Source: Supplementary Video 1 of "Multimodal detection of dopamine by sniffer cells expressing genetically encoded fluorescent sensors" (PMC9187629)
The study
The authors make "sniffer" cell lines, Flp-In T-REx 293 (HEK293-type) cells with tetracycline-inducible expression of genetically encoded fluorescent dopamine sensors, compare the sensors, and test possible uses in cell cultures and brain tissue.

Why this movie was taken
It tests sniffer cells on sparsely seeded mouse midbrain dopaminergic neurons, cultured on astrocytes. Green: sniffer cells expressing GRAB-DA1H, a high-affinity D2 receptor-based sensor with slow off-kinetics that brightens when it binds dopamine (it also binds noradrenaline, less potently). Red: tdTomato, expressed through a Cre-dependent AAV in neurons from DAT-IRES-Cre mice, to identify individual dopaminergic neurons. The culture is stimulated with 90 mM KCl, a depolarising stimulus; a "90mM KCl" label is printed in the last frame, but its onset is not given here. Single merged panel, fluorescence microscopy; 28 frames, printed clock 0 to 27 s, so about 1 s per frame. The length of the white scale bar is not stated.

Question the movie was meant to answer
Does the green fluorescence of the sniffer cells change around the time of KCl stimulation, and if so when, where and by how much?

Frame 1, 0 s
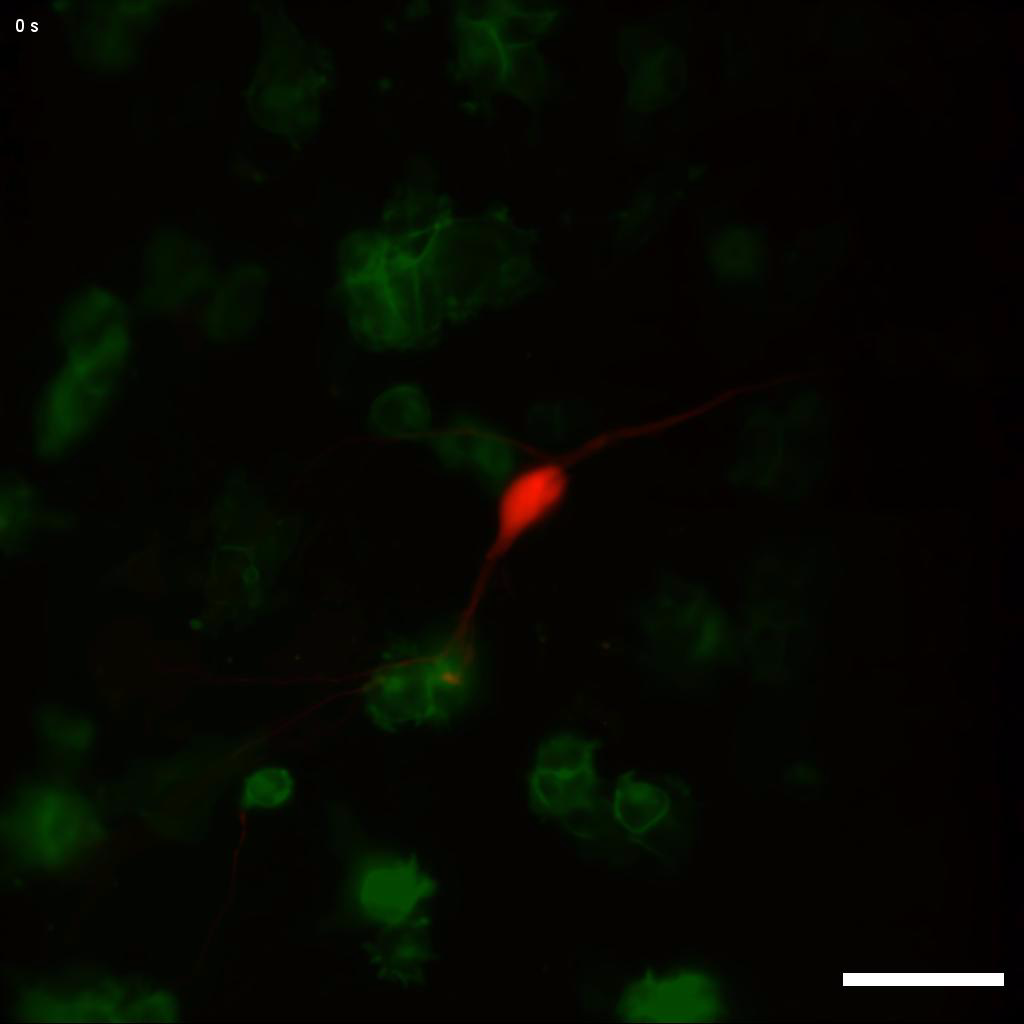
A single dopaminergic neuron, filled with tdTomato, shares its culture with scattered sniffer cells that act as living dopamine detectors; the supporting astrocytes are unlabelled. In such neurons, VMAT2 loads dopamine into vesicles, calcium entry triggers their fusion at axonal varicosities and also from soma and dendrites, and DAT recaptures the transmitter as it diffuses away. High KCl should collapse the potassium gradient, depolarise the neuron and open its voltage-gated calcium channels. Dopamine reaching a sniffer cell would bind GRAB-DA1H and change the receptor's shape, brightening its fluorescent module; slow unbinding should make that signal outlast a brief release. The test is therefore whether sniffer cells near this neuron report release.

At 0 s the sniffer cells show only modest fluorescence, strongest along their outlines and shared borders, as expected for a plasma-membrane receptor. Cells differ in brightness far from the neuron as well as near it, so this probably reflects expression level, cell thickness and focus more than dopamine; each cell must be its own reference. The neuron is well placed: its soma extends several neurites, and one branches at a sniffer cluster, with another thin process ending beside a small round sniffer cell. Which are axons cannot be told, and overlap does not prove contact.

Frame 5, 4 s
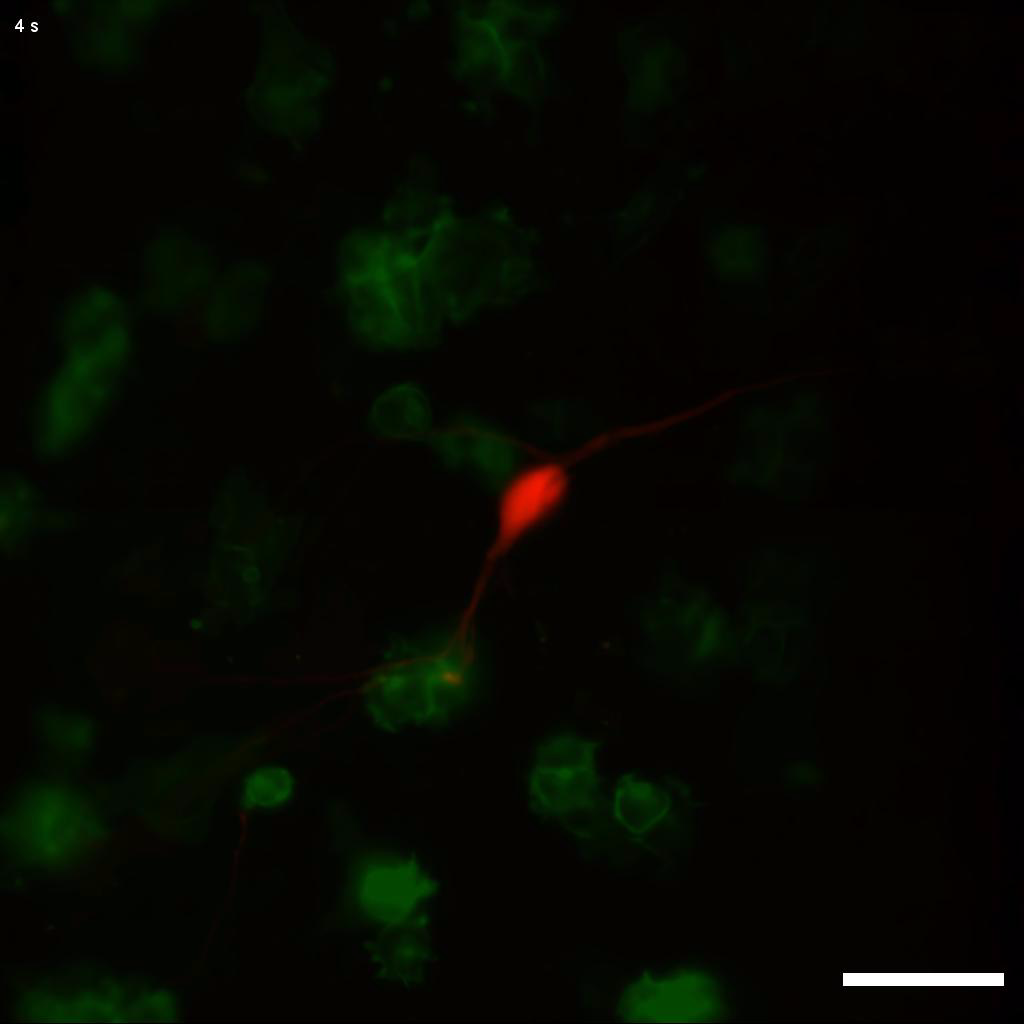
The sniffer cells hold a steady baseline over these four seconds: neither those along the neuron's processes nor those far from it brighten beyond frame-to-frame flicker, so there is no sign of a rise in dopamine at their membranes. Because GRAB-DA1H releases dopamine slowly, it would tend to add up repeated small releases, and a flat signal therefore suggests that any ongoing release is steady or too small to detect here. Midbrain dopaminergic neurons often fire spontaneously in culture, so some tonic dopamine could already be part of this baseline; the movie cannot separate that from the unbound sensor's own fluorescence.

The neuron keeps its shape and tdTomato filling, but tdTomato does not report voltage or calcium, so its firing is unknown. The KCl has probably not yet acted, though its onset is not marked. The steadiness also shows little bleaching, giving each cell a usable reference for a later rise.

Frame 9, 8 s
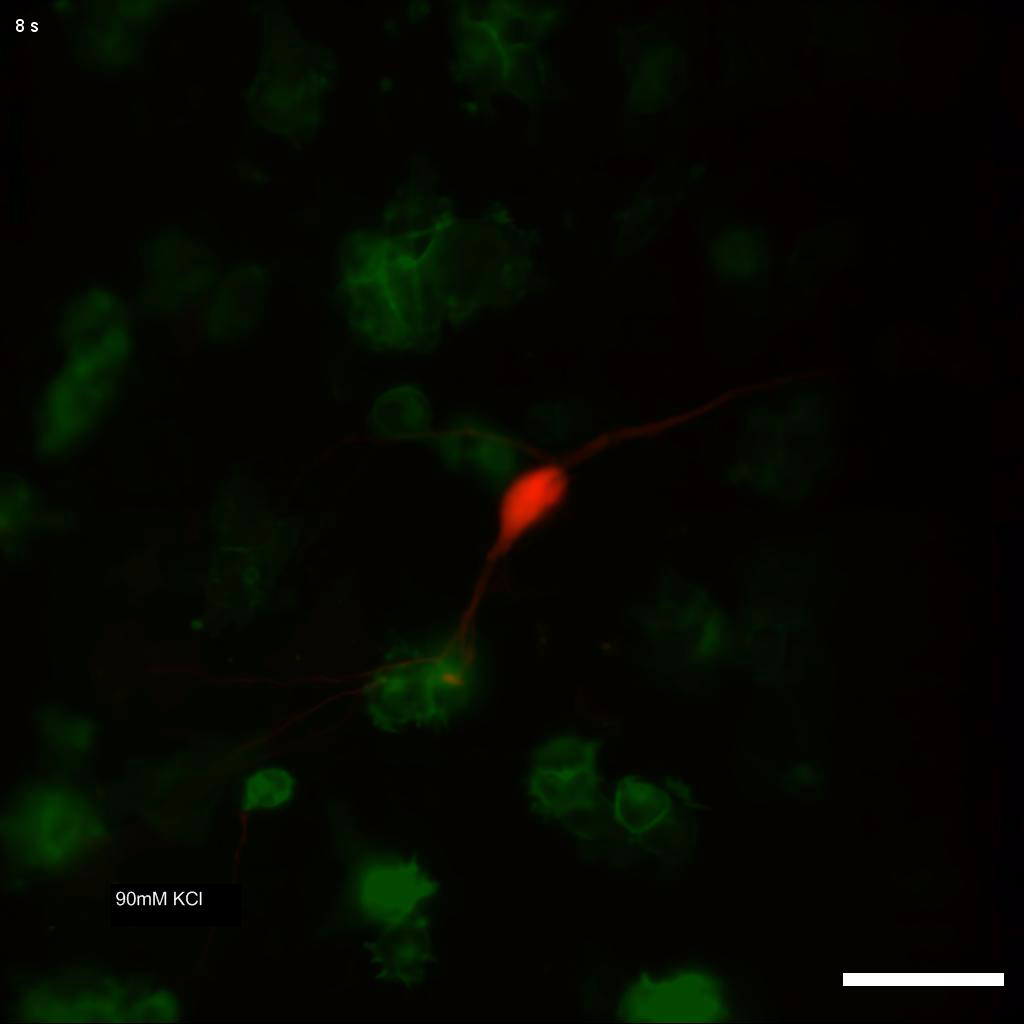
The sniffer cells begin to report a change in this interval. They stay flat from 4 to 6 s; the first ones start to brighten at about 7 s, and by 8 s, when the 90 mM KCl label first appears, many are just above baseline. The dim cell at the end of the neuron's long process is up by about a quarter, the outer cell of the off-side pair by about 12%, and the small round cell and the neurite-branch cluster by only about 5%, still too little to see easily by eye. The large cluster beyond the soma has not moved.

This is the onset expected if GRAB-DA1H is starting to bind dopamine. High potassium should move the potassium equilibrium potential from about -90 mV to near -10 mV, open the neuron's calcium channels and fuse its vesicles within milliseconds. Because the first rise slightly precedes the label, the label probably marks the addition only to within a second or so.

The earliest cells include several far from the visible soma. Dopamine from unseen axon or from neurons outside the field could reach them, but KCl also depolarises HEK cells, so a direct effect on the sniffer cells is not yet excluded.

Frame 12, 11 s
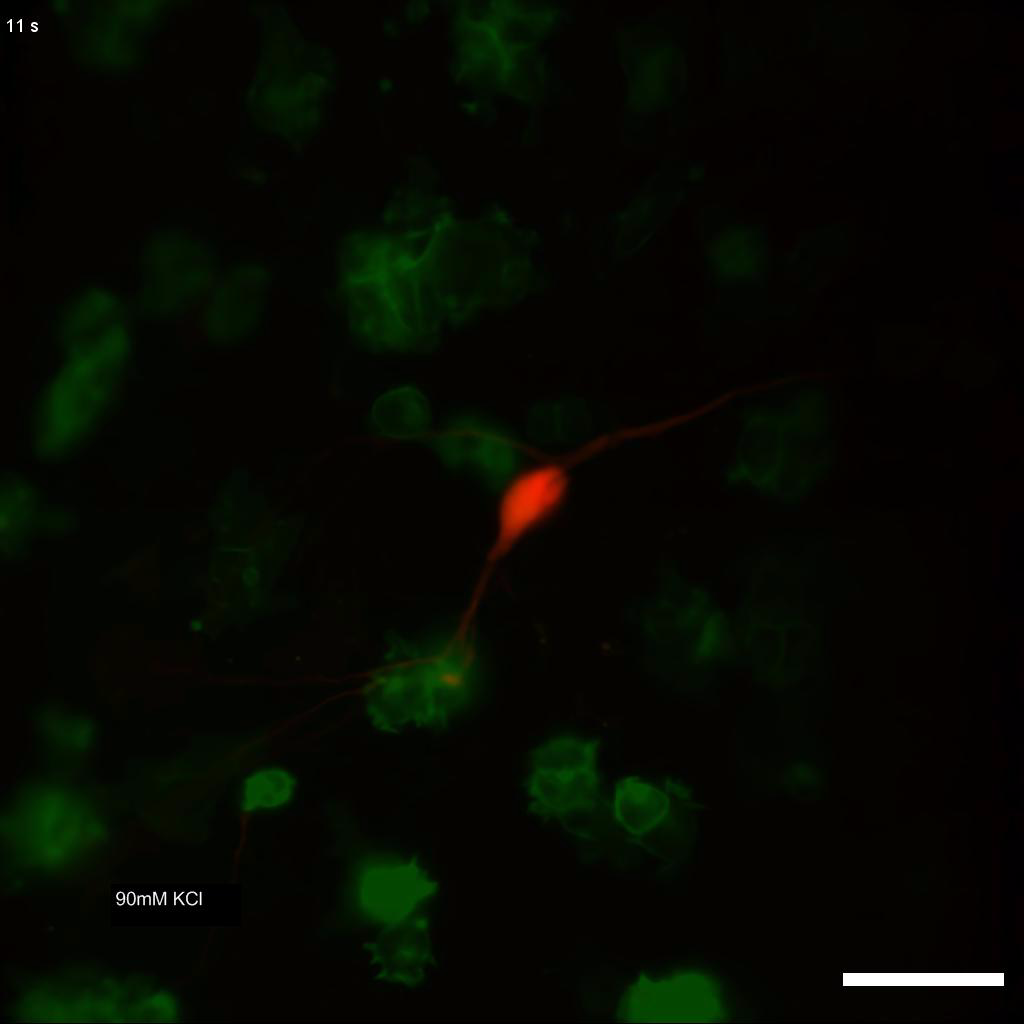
The sniffer cells now brighten together, the clearest change of the movie so far and the one expected if dopamine is reaching their membranes. Between 8 and 11 s the dim cell at the end of the neuron's long process climbs to about 70% above its baseline, the dim cell just past the soma to about 50%, the off-side pair to about 20-35%, the cell beside the soma to about 30%, the small round cell to about 23% and the neurite-branch cluster to about 15%. Distant cells at the field's edges also rise, by roughly 10-20%.

The rise takes seconds, whereas GRAB-DA1H half-activates in about 0.14 s in a dopamine puff [PMC7672611]. The sensor is therefore probably following a slowly climbing concentration, set by KCl arrival, continued release and diffusion. The timing does not spread outward from the soma: cells on the small round cell's side of the culture reach half their rise at about 8-9 s, the cell beside the soma and the neurite-branch cluster at about 10 s. That order fits a stimulus or dopamine front crossing the bath, or release from axons not seen here, better than one source at the soma.

The large cluster beyond the soma and the round cell next to the soma-side responder stay flat, so neither a brighter lamp nor a general focus shift explains the rise.

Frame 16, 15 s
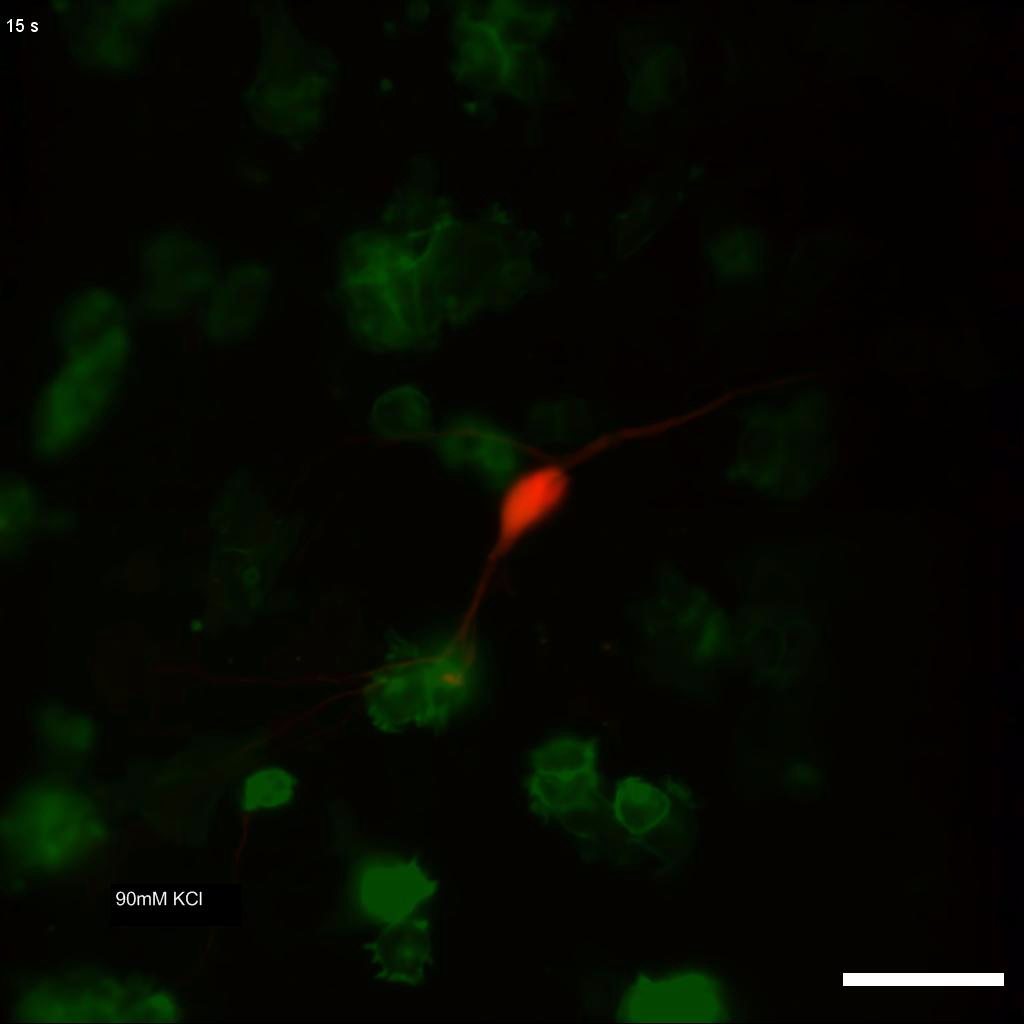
The sniffer cells complete their rise and settle onto a plateau, so whatever GRAB-DA1H is reporting has stopped climbing quickly by 13 to 15 s. The dim cell on the long process stands about 80% above baseline, the cell beside the soma and the outer pair cell about 40%, the small round cell about 28% and the neurite-branch cluster about 23%, still creeping up. Since the sensor's full range is about 90% [PMC7672611], the strongest responder may be close to its ceiling, although brightness read from a display is only approximate.

A plateau means binding and unbinding now balance, with dopamine supply roughly matching uptake and dilution. The small round cell, which began as an outline around a brighter patch, now looks like a nearly filled disc because its rim and centre have both gained about a quarter; it has brightened as a whole rather than changed shape.

The response is shared by about three-quarters of the sniffer cells, including distant ones, so it is not confined to those touching the visible neuron. The large cluster, the round cell one step from the soma and a few dim cells remain flat. They share the bath with responders, which argues against a uniform KCl effect on all membranes; they may carry less working sensor or see less dopamine.

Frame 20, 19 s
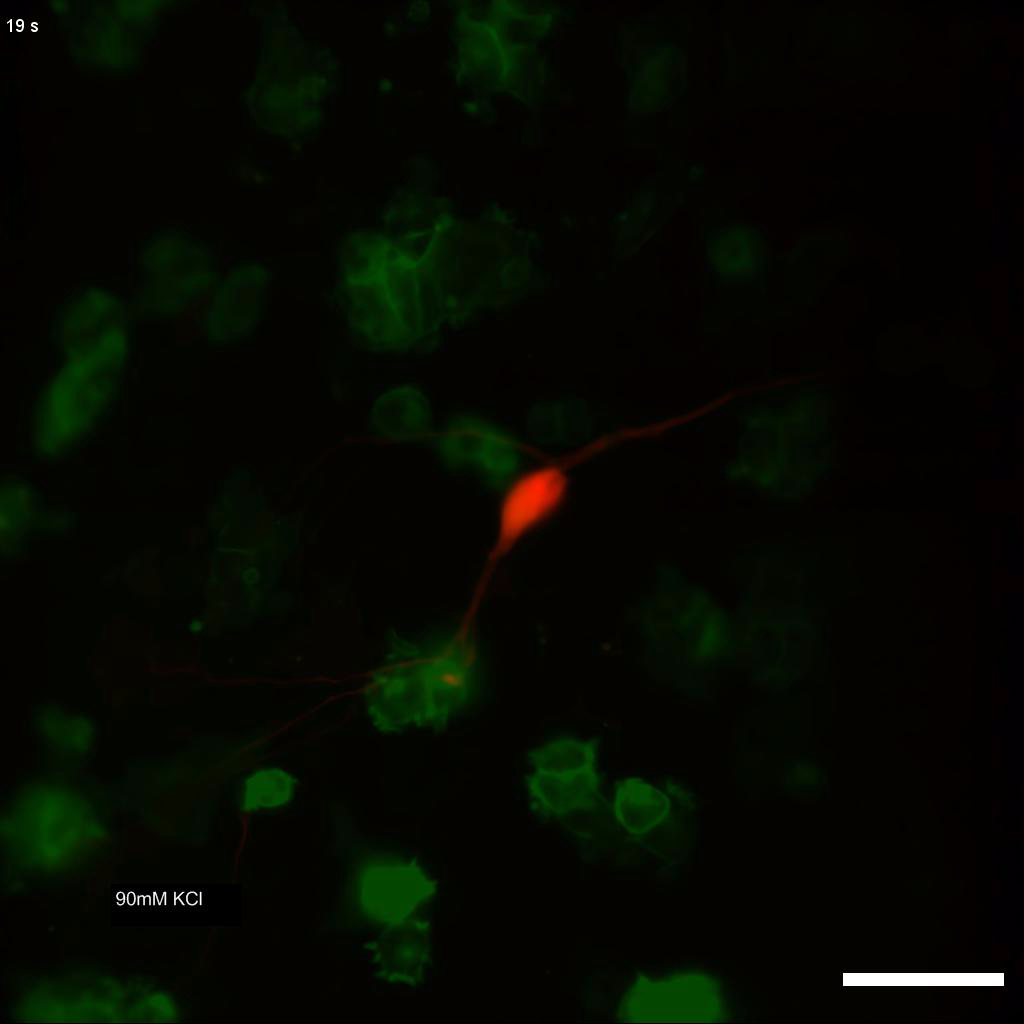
The sniffer cells hold their raised GRAB-DA1H signal from 15 to 19 s. The cell on the long process stays near 80% above baseline, the off-side pair near 30-40% and the cell beside the soma near 45%. The neurite-branch cluster still edges up, to about 27%, while the small round cell slips slightly to about 24%.

Such a steady level is informative, because the sensor loses dopamine with a half-time of about 2.5 s in other work [PMC7672611]. A single brief burst at 8 to 11 s would have faded substantially by now, so dopamine probably remains present, through continued release under sustained depolarisation, slow clearance, or both. DAT works less well in a depolarised neuron, which could help dopamine linger, though nothing here measures uptake.

Depolarisation lowers dopamine's potency at D2 receptors about fourfold [PMC7577048]. If the sensor keeps that property, KCl acting on the sniffer cells would tend to reduce their signal, not produce this increase. A distant round cell gains a sharper dark centre as it brightens, so focus contributes there, but not to the broad plateau.

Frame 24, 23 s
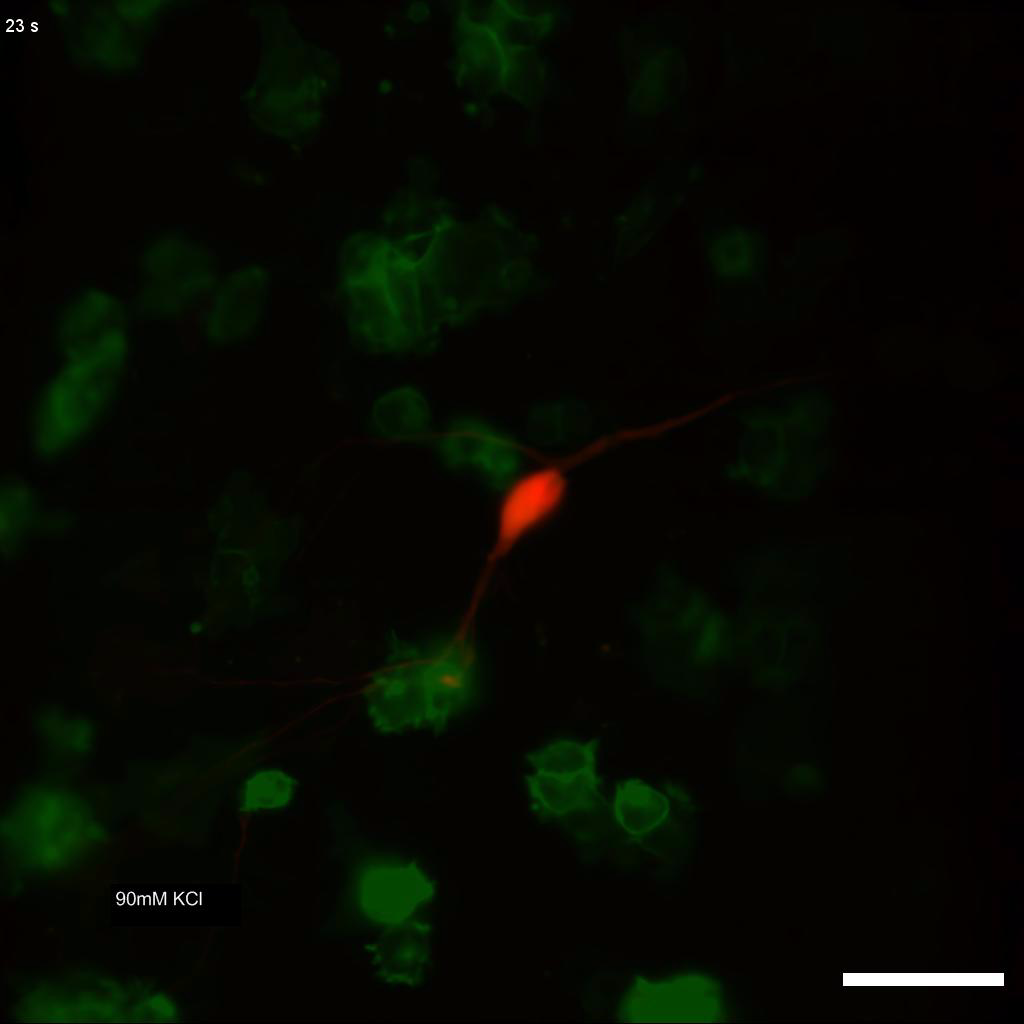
The sniffer cells remain bright through 23 s, but the response is beginning to differ between them. The cell on the long process, the off-side pair, the cell beside the soma and the neurite-branch cluster keep their raised GRAB-DA1H signal, whereas two bright groups at the edge of the field on the small round cell's side, among the first to respond, are losing part of their rise; one falls from about 21% to 15% above baseline. The small round cell eases only slightly.

For the sustained cells, a plateau lasting several sensor off-times continues to indicate maintained dopamine rather than one trapped burst. For the early responders, the decline could mean that dopamine is starting to wash or diffuse away there first, in the order it arrived, or that release is weakening as calcium channels inactivate and ready vesicles run down. Bleaching alone is less likely, because the unresponsive large cluster hardly dims.

The neuron's soma shows no swelling. Its outline and the cells around it shift slightly together near the end of the interval, so small changes in membrane sharpness now say little about binding.

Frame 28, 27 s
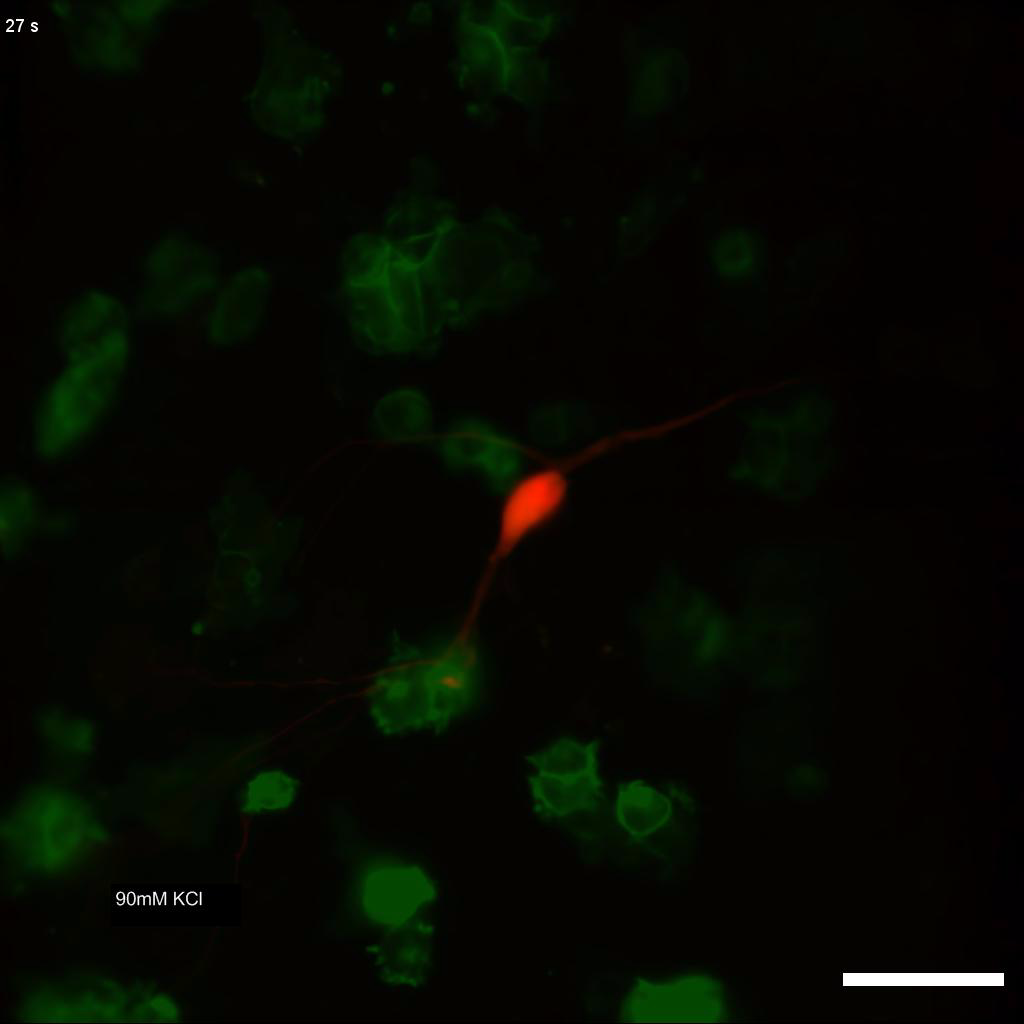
The sniffer cells end the recording still brighter than they began, with GRAB-DA1H only slowly retreating from its plateau. At 27 s the cell on the long process remains about 67% above baseline, down from about 80%; the off-side pair stays at 30-40%, the cell beside the soma at about 40%, the neurite-branch cluster at about 28% and the small round cell at about 22%. Only the bright edge groups that rose early have lost roughly a third to a half of their gain.

The response has therefore lasted well beyond the sensor's own off-time, which suggests that depolarisation keeps dopamine elevated around the cells or that clearance is slow in this bath. Some cells are still flat, among them the large cluster beyond the soma, so the culture's detectors are not all equally responsive.

The movie supports a KCl-evoked signal, most simply dopamine release. It does not prove that the visible neuron is the source: the timing does not spread from its soma, neurons outside the field could contribute, and no receptor blocker or neuron-free culture shows what KCl does to the sniffer cells alone.

